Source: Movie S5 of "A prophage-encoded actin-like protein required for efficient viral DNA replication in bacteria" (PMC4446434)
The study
The authors examine AlpC, an actin-like protein encoded by the CGP3 prophage of the bacterium Corynebacterium glutamicum, and its possible role during prophage induction.

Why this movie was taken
It is a control for the photobleaching (FRAP) experiments, testing for dark-state reversal, in which mCherry could regain its fluorescence by itself. Cells carry plasmid-encoded AlpC-mCherry under the native promoter, induced with 5 µM mitomycin C, and were fixed with 1% formaldehyde for 30 min before imaging. A 561 nm laser pulse (0.01 s) was given after the first image; the white circle marks the bleaching spot. mCherry is shown in false colour, from black through red to yellow-white as intensity rises. The three panels show the same field: original, background-normalized, and compensated for bleaching caused by imaging. Images every 10 s; the printed clock ends at 290 s. Scale bar 2 µm.

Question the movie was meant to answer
In fixed cells, how does AlpC-mCherry fluorescence in the bleached spot behave over time after the laser pulse?

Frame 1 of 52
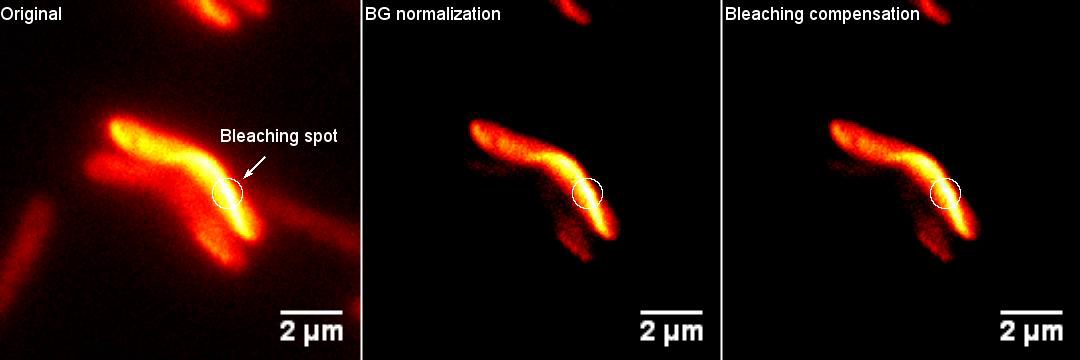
These are *Corynebacterium glutamicum* cells whose CGP3 prophage has been pushed toward induction. Mitomycin C crosslinks DNA, and the damage is known to activate CGP3, with alpC among the first genes to respond (PMC5539076); here it should also drive AlpC-mCherry from its native promoter. AlpC is actin-like and couples ATP hydrolysis to polymerization, but it is thought to form bundles that may slide along each other rather than to treadmill (PMC5539076). In a living cell, a bleached stretch could therefore regain signal through filament sliding, subunit exchange or diffusion of unbleached protein.

Formaldehyde has crosslinked the proteins here, so those routes should be largely closed. Any recovery would then point to mCherry returning from a reversible dark state, or to incomplete fixation.

Before the pulse, the central cell, about 6 µm long and bent, holds AlpC-mCherry in a dense, continuous strand running from the bend toward one pole, probably a filament or bundle preserved by fixation. The other half carries a more even signal, probably unassembled or unresolved AlpC. The targeted spot lies across the strand and is still fully fluorescent. The other cells differ widely: the one alongside and one at the field edge are moderately bright, while others carry only about a fifth of the far half's signal. That fits uneven prophage induction or plasmid expression, although some may lie out of focus.

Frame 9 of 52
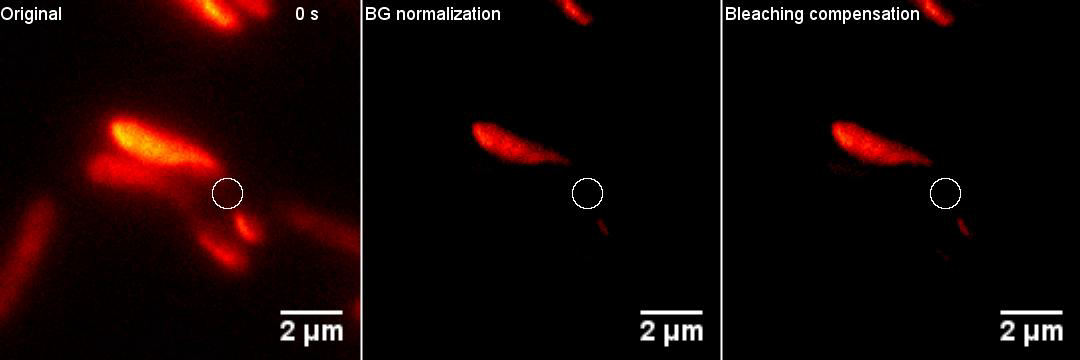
The laser pulse has switched off mCherry across the middle of the AlpC strand, splitting the cell's signal into a long remnant in the far half and a short, dimmed stub near the close pole. AlpC itself is probably still there, with its strand intact but carrying dark fluorophores. Some may be permanently destroyed and others parked in a reversible dark state, which this single time point (0 s) cannot separate.

The loss reaches well beyond the circle. The adjacent cell also darkens on the side facing the spot, and since protein cannot pass between cells, spread of laser light best explains that. The same spread probably accounts for much of the dimming in the target cell. Its far half still keeps a strong signal that tapers toward the gap; unfixed, freely diffusing protein would typically even out along a bacterium within seconds. That fits crosslinked AlpC, though the coming frames must test it.

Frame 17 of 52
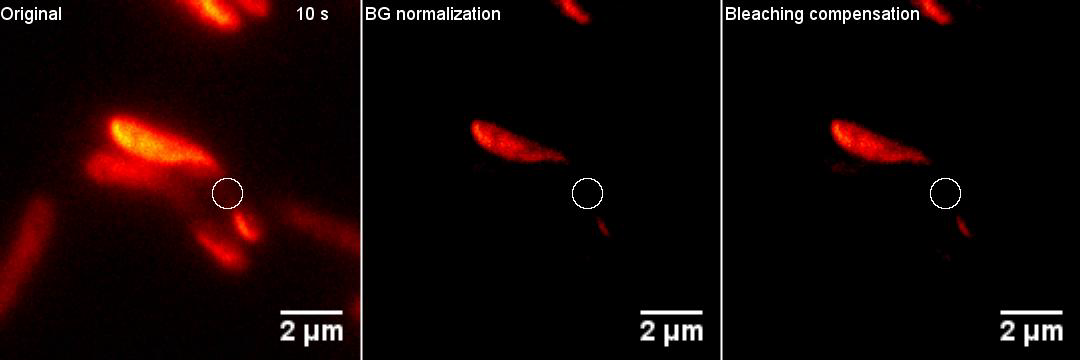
Crosslinked AlpC is not refilling the bleached stretch: ten seconds after the pulse the circle is still almost as dark as before, having regained at most about 1% of what it lost, and the far half ends in the same taper at the same place. In living bacteria, freely diffusing protein would usually have flattened such a gradient by now, since GFP in *E. coli* typically diffuses at several µm²/s (PMC3182251). This supports the view that fixation holds most AlpC-mCherry in place. It says little about filament turnover, which can be slower than this.

The stub beyond the spot and the neighbouring cell's end on that side look about 2% brighter. Some cells well away from the pulse brighten just as much, so this is more likely a small focus or intensity change than mCherry leaving a dark state where stray light had partly dimmed it. The far half is unchanged within that scatter.

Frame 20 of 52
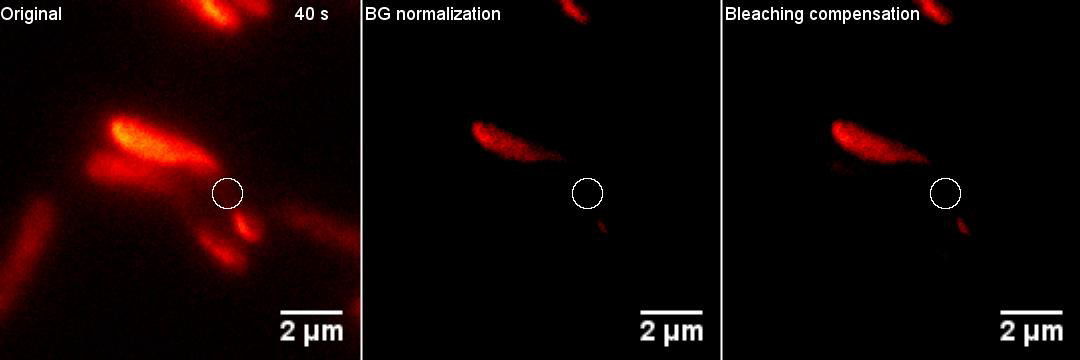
The bleached stretch of the AlpC strand stays dark through 40 s, so neither protein exchange nor mCherry's own reactivation is visibly restoring it. The far half still tapers to the same place beside the gap, as expected if crosslinked AlpC-mCherry cannot move down the cell.

The far half fades gradually, but this is not protein draining into the gap, because the gap gains nothing and cells away from the spot fade too. Repeated imaging is probably destroying fluorophores throughout the field. Compensation softens the loss seen after background subtraction without removing it, so the corrected far half also dims.

The stub and the neighbouring cell's end fade along with the rest, with no sign of local reactivation where the pulse had only partly dimmed the mCherry. A slower dark-state return remains possible, and a very faint one could be masked by ongoing bleaching or by background subtraction.

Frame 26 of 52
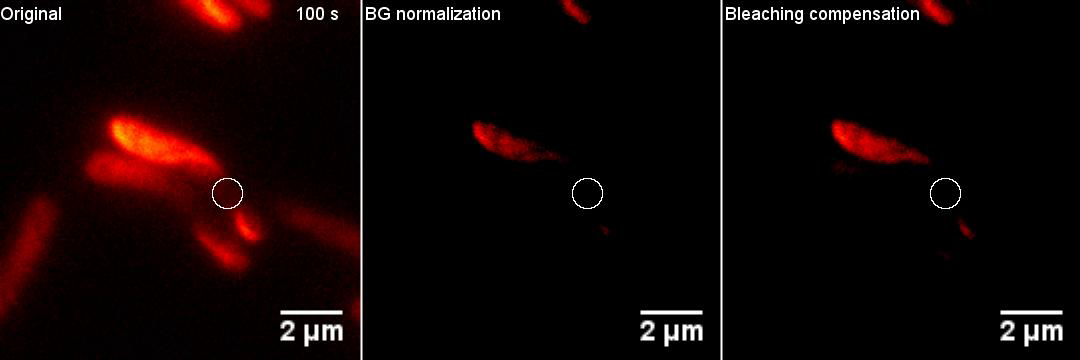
The bleached stretch of AlpC-mCherry stays dark from 40 to 100 s, so the slower dark-state return I left open has not appeared on this timescale. Most of the mCherry hit by the pulse was probably destroyed for good; a recovery too faint to see here cannot be excluded.

Crosslinked AlpC also keeps its place: the far half still ends in the same taper beside the gap, and the stub beyond the spot does not extend back toward it. Even a slow, mobile pool would probably have blurred that boundary by now, so fixation appears to hold the more even signal as well as the strand. The slight fading of the far half in the uncompensated signal largely disappears after compensation, which fits imaging bleaching rather than protein loss.

For live-cell FRAP, clear recovery within about 100 s would therefore be hard to blame on mCherry alone, provided formaldehyde has not altered its photochemistry.

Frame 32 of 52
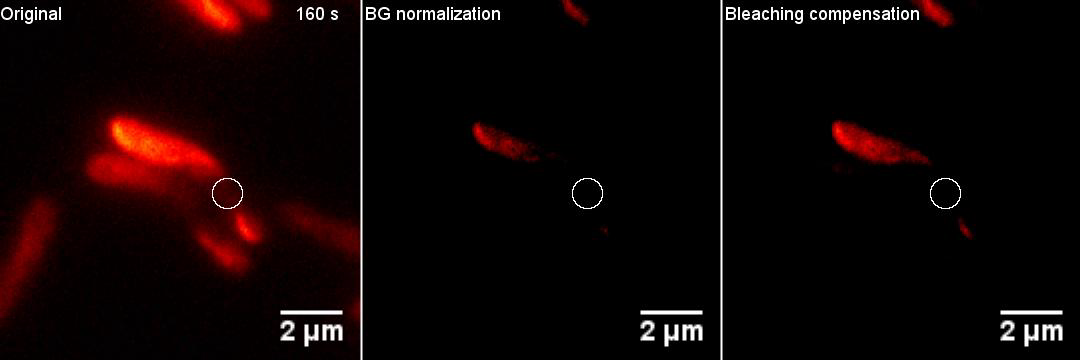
Neither AlpC exchange nor mCherry reactivation is visibly restoring the bleached stretch, which stays dark from 100 to 160 s in the original signal and after compensation. Any dark-state return must therefore be slower than this, or too weak to show above background.

The unbleached AlpC-mCherry in the far half keeps fading slowly, losing about a tenth of its original signal, and an untouched cell away from the spot loses the same share. Imaging is therefore probably still destroying fluorophores across the field; compensation offsets this only partly, and the corrected far half dims as well. After background subtraction, the thin end of the far half and the stub beyond the spot fade out and reappear from one image to the next. That is dim signal hovering near the cutoff, not filament shrinking or regrowing: in the original signal both keep their place and shape. Crosslinked AlpC thus still shows no detectable movement toward the gap.

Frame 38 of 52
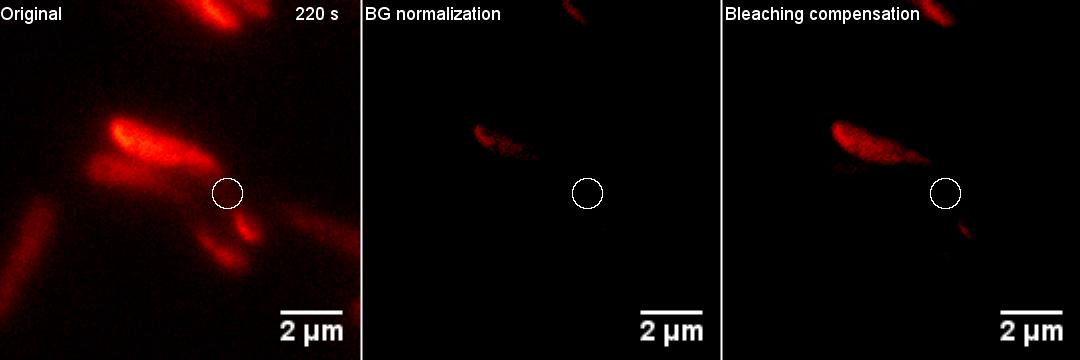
The crosslinked cell stays unchanged where it matters: from 160 to 220 s the bleached stretch of AlpC-mCherry remains dark in the original signal and after compensation. Neither protein exchange nor mCherry reactivation restores it visibly within nearly four minutes, which extends the limit on any slow dark-state return.

The far half keeps losing fluorescence and, after background subtraction, breaks into two faint patches that dip at 210 s and partly return at 220 s. AlpC is not coming apart there, because the original signal stays continuous with the same outline and taper; mCherry is probably just bleaching toward the subtraction cutoff, with the brightest region at the far pole lasting longest. The stub drops below that cutoff but keeps its place in the original signal. Compensation keeps the far half visible as one piece, yet it still loses about a fifth of its corrected signal. Untouched cells dim too, so the correction probably falls short of the true imaging loss, rather than protein leaving the far half.

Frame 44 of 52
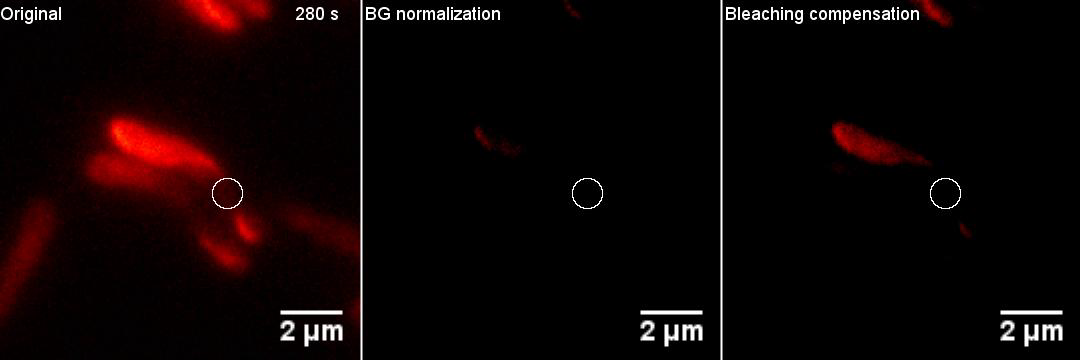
The bleached stretch of AlpC-mCherry remains dark from 220 to 280 s, so almost five minutes after the pulse neither mCherry reactivation nor AlpC exchange has visibly restored it. The far half and the stub keep their shape and their distance from the gap, as expected if crosslinking still holds AlpC in place. Both dim a little further, as does the cell beside the far half, which fits continued imaging bleaching. The thinning patches after background subtraction are the same fading signal, since the original signal stays continuous.

For live-cell FRAP, this makes spontaneous mCherry return an unlikely source of clear recovery within this time. It does not by itself identify AlpC turnover: living cells could also refill the spot by diffusion or filament sliding, or by newly made AlpC-mCherry, which fixed cells cannot produce. New protein would probably add little, because mCherry typically needs tens of minutes to mature. This is also one spot in one cell.

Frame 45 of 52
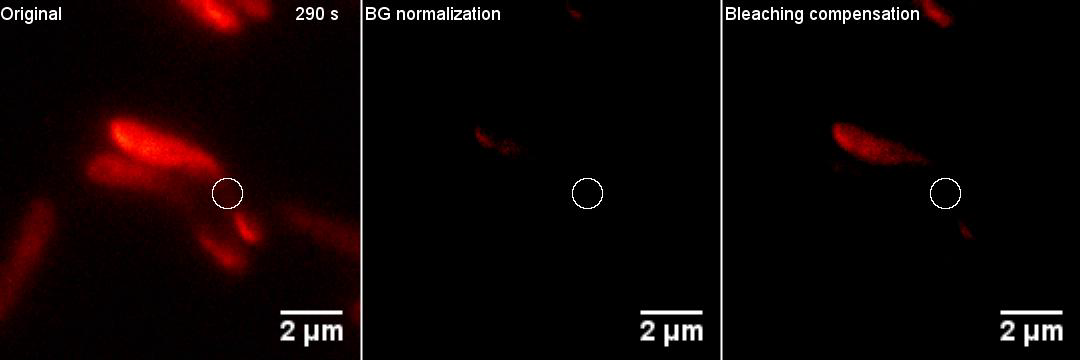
The fixed cell did not visibly change in these last 10 s: the bleached stretch of AlpC-mCherry is still dark at 290 s, the last time on the clock. Over nearly five minutes, this spot has therefore shown no detectable mCherry reactivation or refilling by AlpC, although a return of a few per cent could still be hidden. The small differences in the far half and stub are no larger than the flicker between neighbouring images.

The far half keeps a slightly brighter edge at the pole and a second, weaker patch farther in, parted by a dip of only several per cent that has stayed in the same place since the pulse. After background subtraction only these brightest parts survive, so they look more separate than they are. Crosslinked AlpC may be held there in clusters or short filaments too fine to resolve, though a thicker or better-focused part of the cell could look similar. Freely moving protein could still look brighter where the cell is thicker, so the lasting taper beside the gap remains the stronger evidence for immobility.

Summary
Mitomycin C had pushed these *C. glutamicum* cells toward CGP3 prophage induction, and formaldehyde then crosslinked their proteins. Before the pulse, AlpC-mCherry in the central cell formed a dense strand, probably a filament or bundle, from the bend toward one pole, with a more even signal in the other half. By 0 s the pulse had darkened the strand's middle, leaving a bright far half and a dim stub; stray light also darkened part of the adjacent cell. Fixation should block subunit exchange, filament sliding and new synthesis, leaving mCherry's own reactivation as the main route to recovery. The gap stayed dark at 10, 100, 220 and 290 s. The far half kept its taper and the stub its place, so most AlpC appears immobile. The surviving signal fell by about a third by 290 s, and untouched cells faded just as much, which fits imaging bleaching rather than protein loss. Compensation offset this only partly.

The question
In this fixed cell, AlpC-mCherry fluorescence in the spot drops by about 90% with the pulse and does not visibly recover over 290 s. Frame 1 shows the intact strand, frame 9 the loss at 0 s, and frames 17, 26, 38 and 45 the persistent gap at 10, 100, 220 and 290 s. The original signal is the better test, because background subtraction cuts the spot to zero: allowing for the fading elsewhere, at most about 2–3% of the lost signal could have returned. In the paper's matching live-cell movie, the spot regains about a fifth of its loss by 10 s and a thin filament crosses it by 290 s, so such recovery would be visible. This argues against substantial dark-state reversal on this timescale. It answers only partly in general: this is one spot in one cell, formaldehyde might alter mCherry, and reactivation before the 0 s image would be missed; one measured mCherry dark state returns in about 1 ms (PMC13034455). It does not show AlpC turnover in living cells.

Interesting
The dense strand occupies only about one half of the cell before the pulse (frame 1). AlpC might nucleate or anchor near one pole, or the other half might hold fine or out-of-focus filaments. The asymmetry is clear in this cell; its cause is a guess. Overexpressed AlpC is known to form longer, curved filaments than native levels do (PMC5539076), so the plasmid copy may contribute to the strand's length. Super-resolution imaging of many cells with pole and phage DNA markers could test it.

The strand ends near the bend. Corynebacteria are known to snap into a V at division, so a septum there might confine AlpC to one daughter and also block exchange with the far half. This is speculative, as no envelope is visible. Membrane or cell-wall dyes could test it.

AlpC-mCherry differs strongly between cells (frame 1). Prophage induction may vary, but so may plasmid copy number or focus; I am fairly sure of the difference, not its cause. A chromosomal fusion with a separate prophage reporter, imaged through focus, could separate these.

